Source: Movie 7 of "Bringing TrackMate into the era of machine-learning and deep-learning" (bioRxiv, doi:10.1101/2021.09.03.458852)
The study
The authors present a new version of TrackMate, a Fiji plugin for tracking objects in microscopy images. It can take object outlines from machine-learning and deep-learning segmentation tools, and they try it on many kinds of live-imaging data.

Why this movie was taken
It is an example of importing label images made by another program (cellpose) into TrackMate. The cells are MCF10DCIS.com human breast cancer cells expressing lifeact-RFP (actin filaments, shown green) and labelled with SiR-DNA (DNA, so nuclei, shown magenta), filmed on a spinning-disk confocal microscope. No treatment is stated. Left panel: fluorescence. Middle: cellpose predictions, each segmented object filled with one colour. Right: TrackMate outlines and tracks. The caption says colour indicates ID, without saying which panel or whether it covers both outlines and tracks. The printed clock runs from 00:00 to 15:10, without units; over 92 frames this fits hours:minutes at 10 min per frame. Scale bar 250 µm.

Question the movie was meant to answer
How do individual cells move over time, and how well can each be outlined and followed from frame to frame?

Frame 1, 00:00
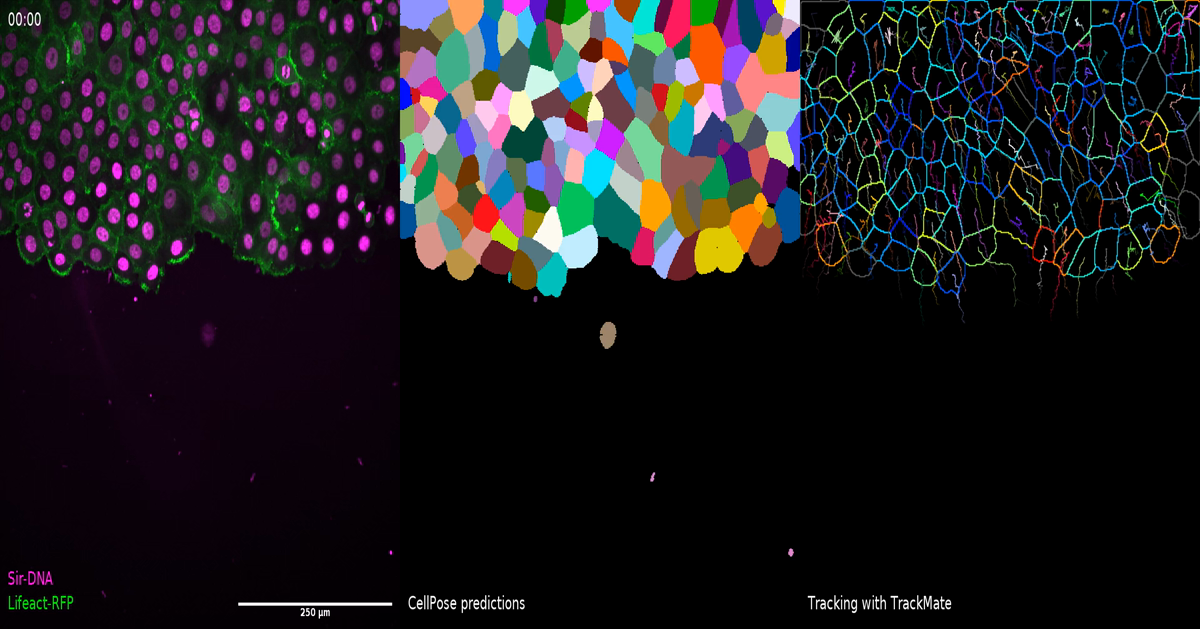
These MCF10DCIS.com cells, a human breast line modelling ductal carcinoma in situ, form a cohesive sheet facing open, cell-free substrate. In epithelial sheets generally, cell-cell junctions anchored to actin transmit force between neighbours, while edge cells extend actin-rich lamellipodia into free space. Rear cells may be pulled along or crawl actively beneath their neighbours. The movie asks how far each cell moves on its own and how far with the group, which requires separating touching cells.

At the start, the sheet is nearly confluent: nuclei are closely packed and the cellpose masks tile as polygons. Lifeact marks filamentous actin at cell borders, with bright patches along parts of the free margin, possibly protrusions or contractile bundles; a still cannot tell which. The margin is already uneven, with bulges and a recess, so the edge cells are not aligned as one straight front. A compact, bar-like SiR-DNA figure in the upper sheet is probably a mitotic cell.

The faint, lifeact-poor object in the gap is probably a detached cell or debris. One two-lobed edge mask covers two nuclei, likely two merged cells. Tracks already reach past the margin, so they apparently preview later positions rather than movement so far.

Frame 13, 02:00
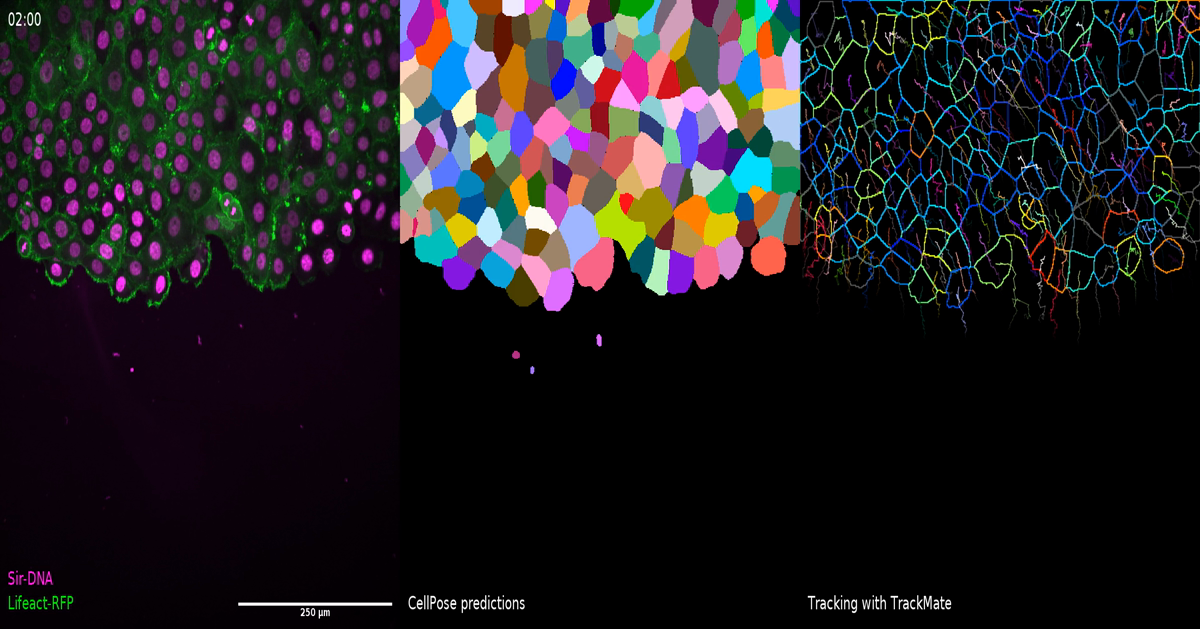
The sheet is now advancing into the free space as a connected front, and many rows move together. Over two hours the two bulges flanking the recess move forward by roughly one nuclear diameter, and cells up to about nine nuclear diameters behind them shift about as far; only the deepest rows behind the second bulge hardly move. The recess's deepest point also stays put, while the wall cell on the first bulge's side moves obliquely across it, so the recess narrows into a cleft. Lifeact lines much of the advancing margin and the cleft walls. That fits lamellipodial crawling, perhaps with contractile actin holding the cleft back, though traction was not measured. The rows behind stay tiled without obvious gaps, so junctions probably keep neighbours coupled as edge cells pull or followers crawl.

Just behind the cleft, a lifeact-rich cell is dividing: its DNA forms a bar by 01:40 and has split into two separating bodies at 02:00.

The object in the gap vanished within 20 minutes, so it was probably drifting rather than attached. Two-lobed masks come and go among edge cells, marking segmentation merges, not cell fusion.

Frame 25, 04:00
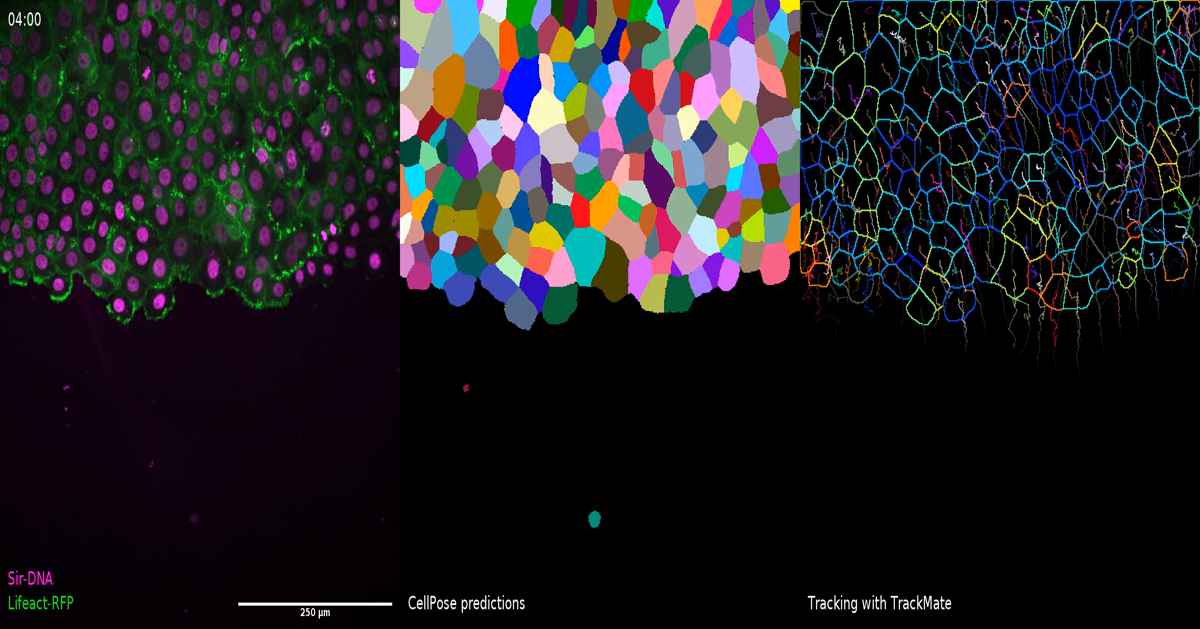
The sheet has closed its cleft and now advances as a more even front. Closure took a little over an hour: the slit lost about half of the depth it would lose by 02:40 and was filled by about 03:10, while the bulges gained only about one nuclear diameter over the whole two hours. A single wall cell from the first bulge's side does most of the visible work. Its nucleus moves sideways by nearly two nuclear widths with almost no forward gain, while its lifeact-lined free edge spreads across the slit to the opposite wall. Crawling and spreading by a wall cell therefore explain the closure better than a contracting cable, and any restraint was temporary. A recess about one and a half nuclear diameters deep remains between this cell and the first bulge. Some of the large masks there may also be merges.

Behind them, the lifeact-rich patch persists because the division's two daughters have settled side by side next to an already lifeact-rich neighbour. Two further cells, one behind the old cleft and one at the margin beyond the second bulge, form DNA bars and separate them by 03:20.

A faint SiR-DNA-positive object moves steadily across the gap, far faster than the sheet, so it is probably drifting debris or a detached cell.

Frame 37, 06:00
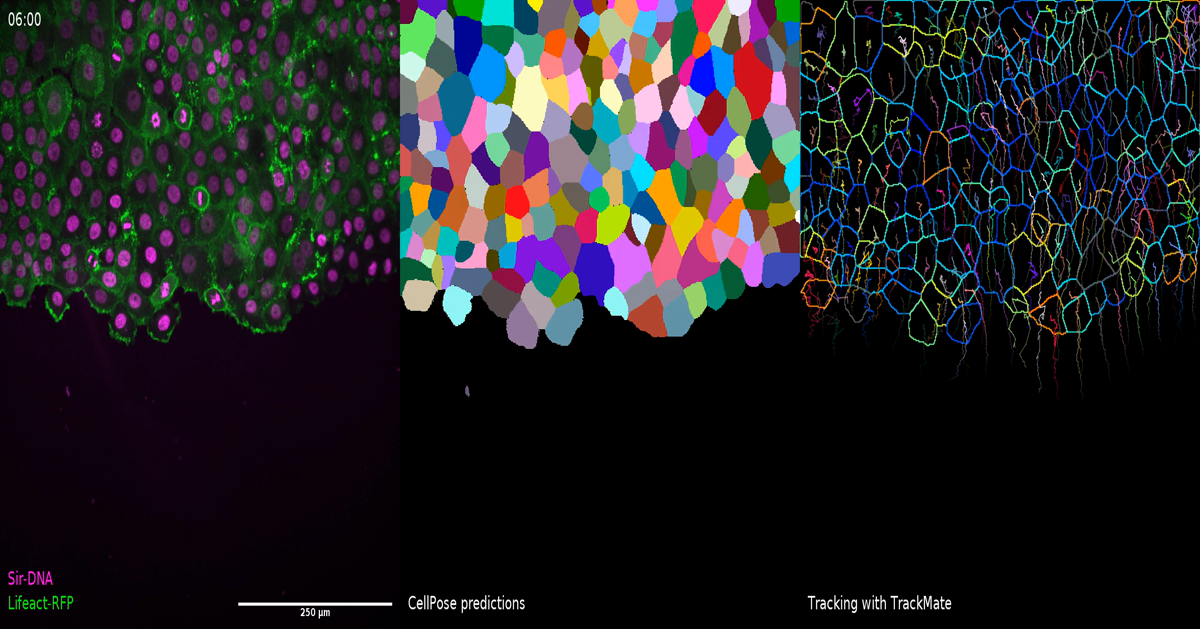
The sheet keeps advancing as a connected epithelium while a cluster of cells enters mitosis within it. The first bulge gains a little over one nuclear diameter in two hours and the second about one and a half, while the recess left beside the first bulge gains less and deepens into a notch. Edge mitosis adds to this late on: the cell that closed the old cleft rounds up around condensed SiR-DNA from 05:50, and by 06:00 its free margin has withdrawn by nearly one nuclear diameter. Entry into mitosis dismantles focal adhesions in other cells [PMC9106588], so this cell has probably lost its grip and protrusion. An edge cell on the notch's other wall also has condensed DNA. Lifeact rims the leading lobes, consistent with crawling edge cells, but cannot show whether they tow the rows behind.

Several rows back, one cell is round, with a lifeact-rich cortex around a bar of compact SiR-DNA, a metaphase plate. Its neighbours remain tightly tiled around it, so rounding opens no visible gap. About ten condensed or paired DNA figures are visible, against three or four at 04:00. Divisions add cells and complicate tracking by splitting one identity into two.

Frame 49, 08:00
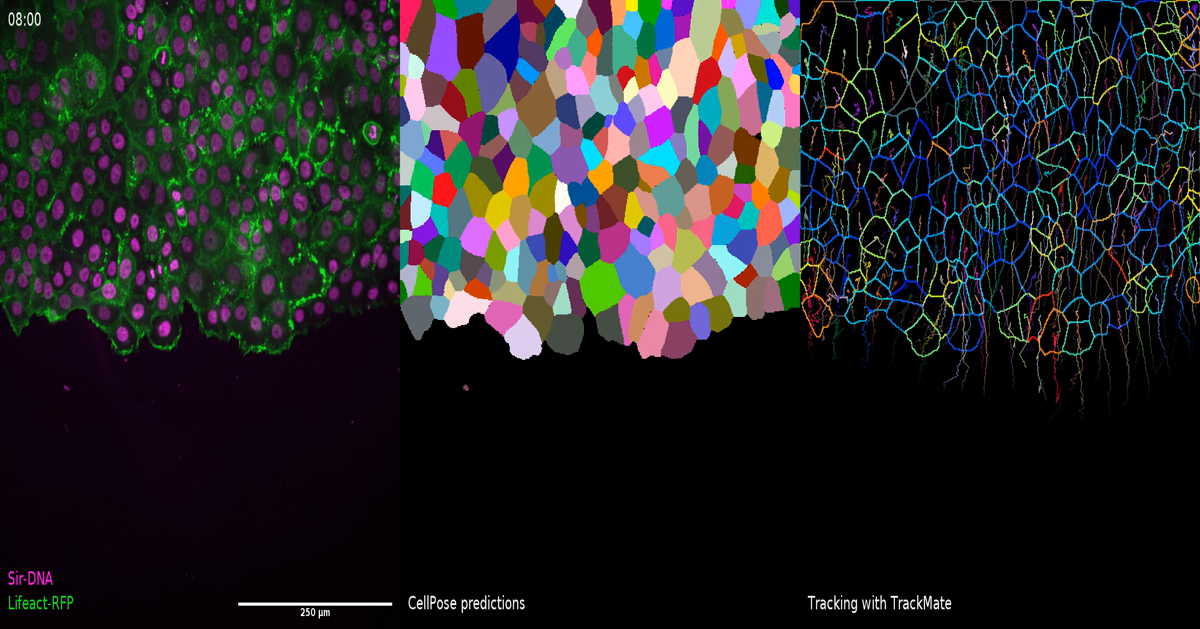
The sheet keeps moving into free space as a connected front, but leadership is being shared out. The first bulge gains only about two-thirds of a nuclear diameter, the second about one and a third, so they are now level; the flank beyond the second gains still more. The notch floor stalls for about 80 minutes, then starts forward. Edge divisions help explain its shape: the rounded cell on the second bulge's side separates its DNA by 06:30 and the one on the first bulge's side by 06:40. The former's margin stays withdrawn until then, after which its daughters respread and regain about one and a half nuclear diameters by 07:30, narrowing the notch into a cleft.

Behind the second bulge, even the deepest cells now move as far as the edge and along straight paths. In other monolayers, cells deep in the bulk start moving later than those at the front [PMC7235313]. Deeper cells behind the first bulge gain about half as much as its edge and wander more. Lifeact has brightened along some borders behind the second bulge, possibly from junctional actin build-up, though a focus change could contribute.

The metaphase cell of 06:00 separates its DNA at 06:10 and leaves two daughters side by side by 06:30. Another rounded, lifeact-rimmed cell with compact SiR-DNA, deep in the sheet, is probably mitotic.

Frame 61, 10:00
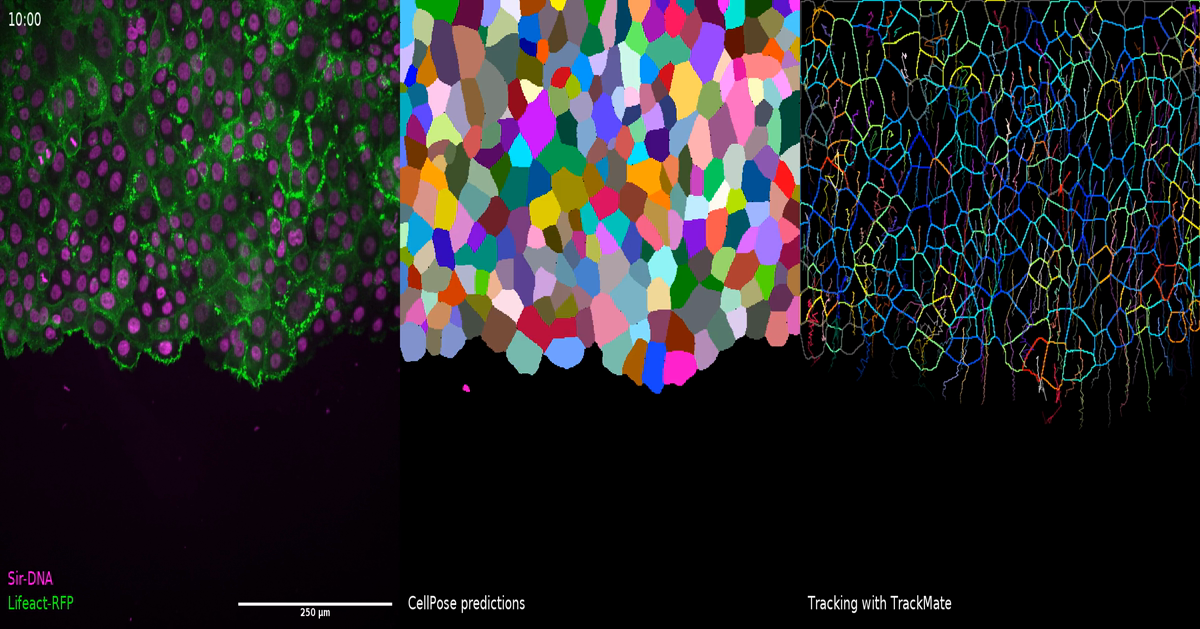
The sheet's leadership has shifted to the second bulge, which gains about two nuclear diameters, mostly after the first 40 minutes, while the first gains only about one. Its tip is now pointed and rimmed by lifeact, consistent with one or a few strongly crawling leader cells. The merged and separate masks there cannot resolve how many cells lead. Rear cells on this side advance about as far as the edge, so the lead rests on many moving rows. The first bulge stays scalloped, two edge cells protruding as separate lobes while remaining joined.

The cleft has not sealed. Its floor, stalled until about 07:20, now advances about as far as the second bulge, leaving a more open notch. This argues against a lasting restraint there; crawling may fluctuate or have recovered after the divisions beside it.

Lifeact stays bright along many borders on the second bulge's side, making a passing focus change less likely, although tension was not measured. Deep in the sheet, two compact SiR-DNA figures on the first bulge's side are probably mitotic. The small object in the gap stays put, unlike earlier drifting material, so it is probably attached debris that cellpose counts as a cell.

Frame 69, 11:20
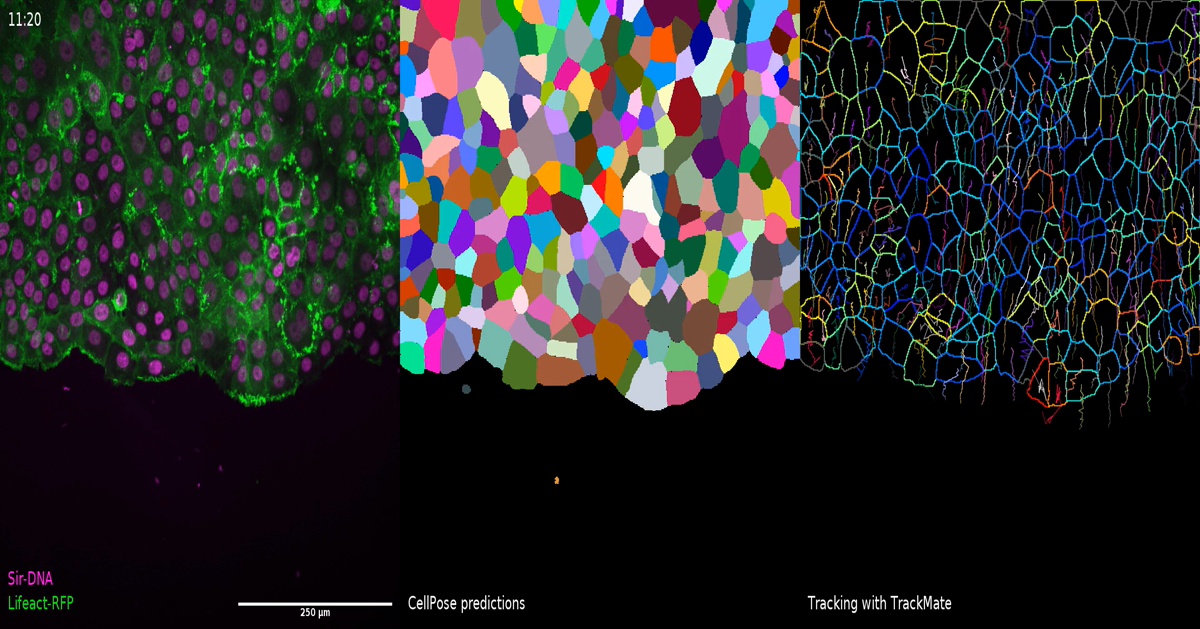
The sheet is evening out its front without losing pace, because the cells in the notch are catching up with both bulges. Each bulge gains about one nuclear diameter in 80 minutes, while the notch floor gains about two. This fits my suggestion that local crawling fluctuates, although neighbours may also be pulling the floor cells forward.

The second bulge's tip is broad from 10:10 to 10:30, pointed again for most of 10:40 to 11:10, then blunt at 11:20, with a nearly continuous lifeact rim across several edge cells. Protrusion there seems to switch within about half an hour between one spot and several joined cells, although lifeact alone cannot distinguish lamellipodial actin from a contractile cable. On the first bulge, one edge cell throws out a narrow protrusion from 10:10 to 10:30; its neighbours then draw level and the scalloping is largely lost.

A few rows behind the first bulge, a cell has rounded up with a lifeact-rich cortex around compact SiR-DNA, probably entering mitosis while the sheet moves. Its neighbours remain tiled around it, so division appears compatible with keeping the epithelium connected.

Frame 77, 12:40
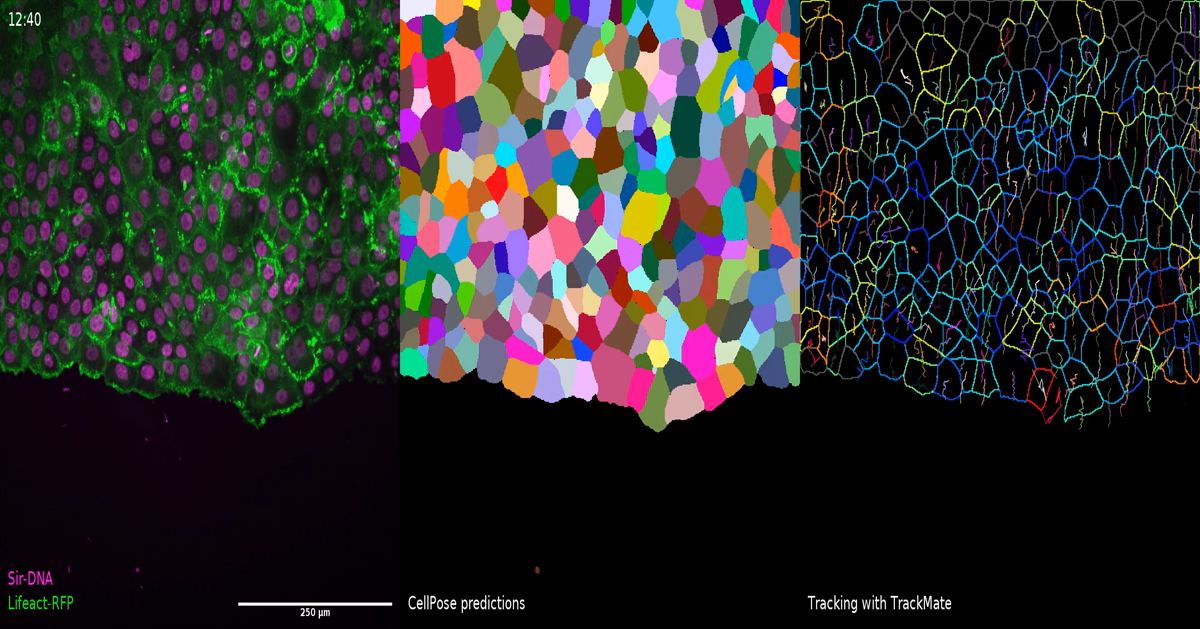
The sheet is turning its two-bulged front into one broad wedge. The notch floor and the second bulge's tip each gain about one and a third nuclear diameters in 80 minutes, the flank beyond the second bulge up to about one and a half, and the first bulge less than one. The first bulge is therefore absorbed into a slope leading to the second, which keeps its lead. Crawling edge cells or pulling along the margin could both produce this. Rows far behind the second bulge move as fast as its edge, and faster than most rows behind the first.

The second bulge's tip sharpens around 11:40, broadens slightly by about 12:00, then sharpens again by 12:20, still rimmed by lifeact. The shared protrusion I suggested was therefore temporary; leadership probably alternates among a few joined cells, though merging masks hide which ones.

The rounded cell behind the first bulge does divide: its DNA separates at 11:40, and two daughters then sit side by side within a lifeact-rich patch. Another cell just behind the second bulge's tip condenses its DNA from about 12:10 and holds it in a bar at 12:40. Tracks shorten toward the movie's end while the front keeps moving, supporting my reading that they preview later positions.

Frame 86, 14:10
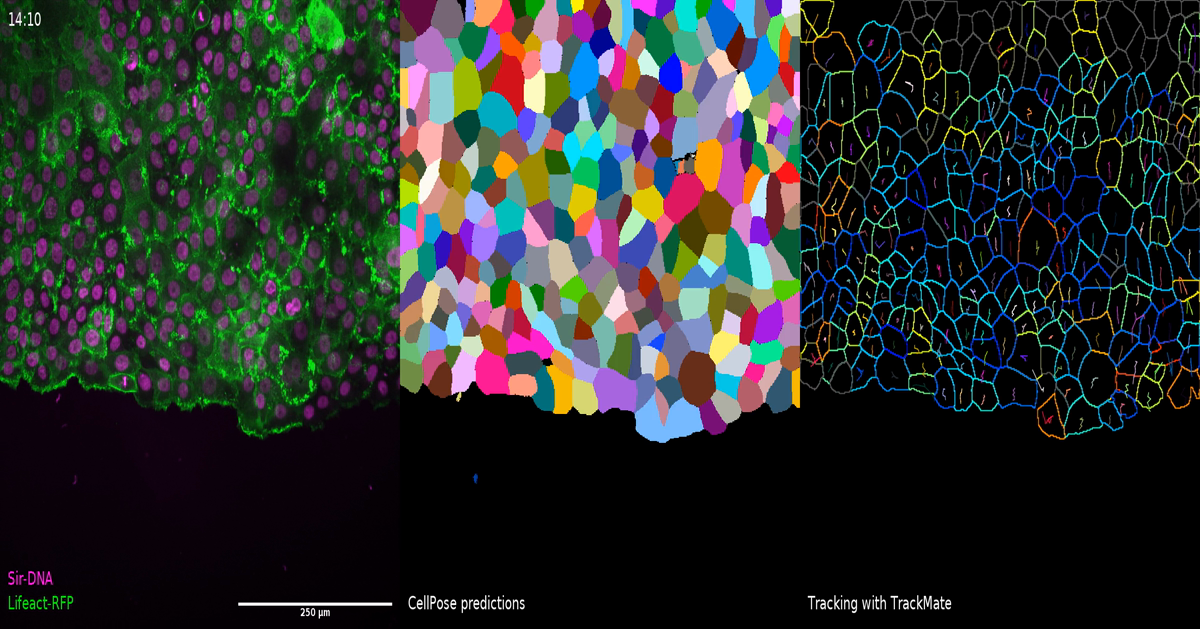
The sheet now advances fastest on the second bulge's outer flank, which gains more than one and a half nuclear diameters in 90 minutes, against about two-thirds at the bulge's tip and about the same along most of the first bulge's side. By about 13:20 the pointed tip is giving way to a broad, blunt lobe, still rimmed by lifeact, so several joined edge cells probably share its protrusion again. A cell just behind the tip separates its DNA at 12:50, shortly before this, though the movie cannot show whether the division changed the lobe. One large mask spans much of the lobe and hides who leads.

Deep behind this lobe, a lifeact-rich cell and a lifeact-poor patch also shift forward by more than a nuclear diameter. The rear thus keeps pace here, whether pulled, pushed or crawling, while cells at every depth behind the first bulge, where nuclei are closer together, move only about half as far.

At that bulge's margin, an edge cell has rounded up since about 14:00, with a lifeact-rich outline around a bar of compact SiR-DNA, a metaphase-like figure. Black slits between masks deeper in the lifeact-poor patch probably reflect failed segmentation rather than torn junctions.

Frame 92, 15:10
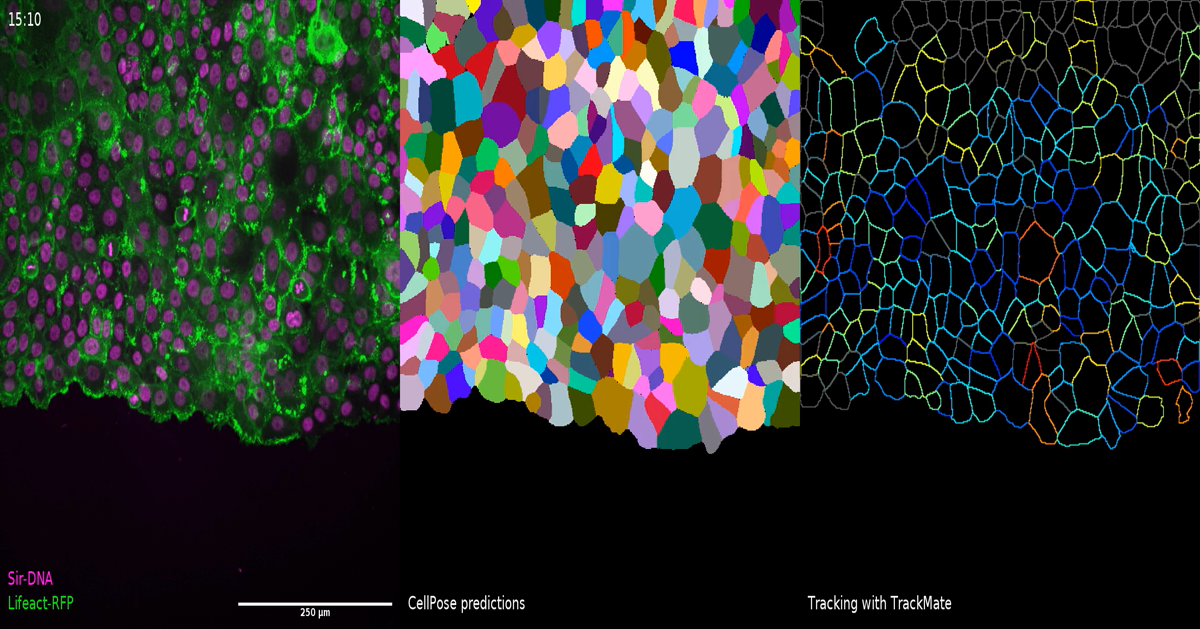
The sheet ends the movie still advancing as one connected epithelium, with its flanks now gaining on its leader. In this last hour the second bulge's tip moves forward by only about half to two-thirds of a nuclear diameter, while the first bulge's far side and the second's outer flank gain roughly one. The leading lobe therefore flattens and widens, still lined by lifeact. Several masks now span it, supporting protrusion shared by joined cells.

Far behind this lobe, the lifeact-rich cell and its neighbours also move forward by about one nuclear diameter, more than the tip. Simple towing by the tip would not explain that; rear cells probably crawl or are pushed as well.

The rounded edge cell on the first bulge's side divides: its DNA separates at 14:40 and two daughters lie along the margin by 15:00, without a visible break in the sheet. A bar of compact SiR-DNA deeper behind the first bulge is probably a metaphase plate, and a rounded, lifeact-rimmed cell behind the second also looks mitotic.

The slits in the lifeact-poor patch disappear from the masks while the patch persists, supporting failed segmentation. Tracks are gone by the last frame, as expected if they preview future positions.

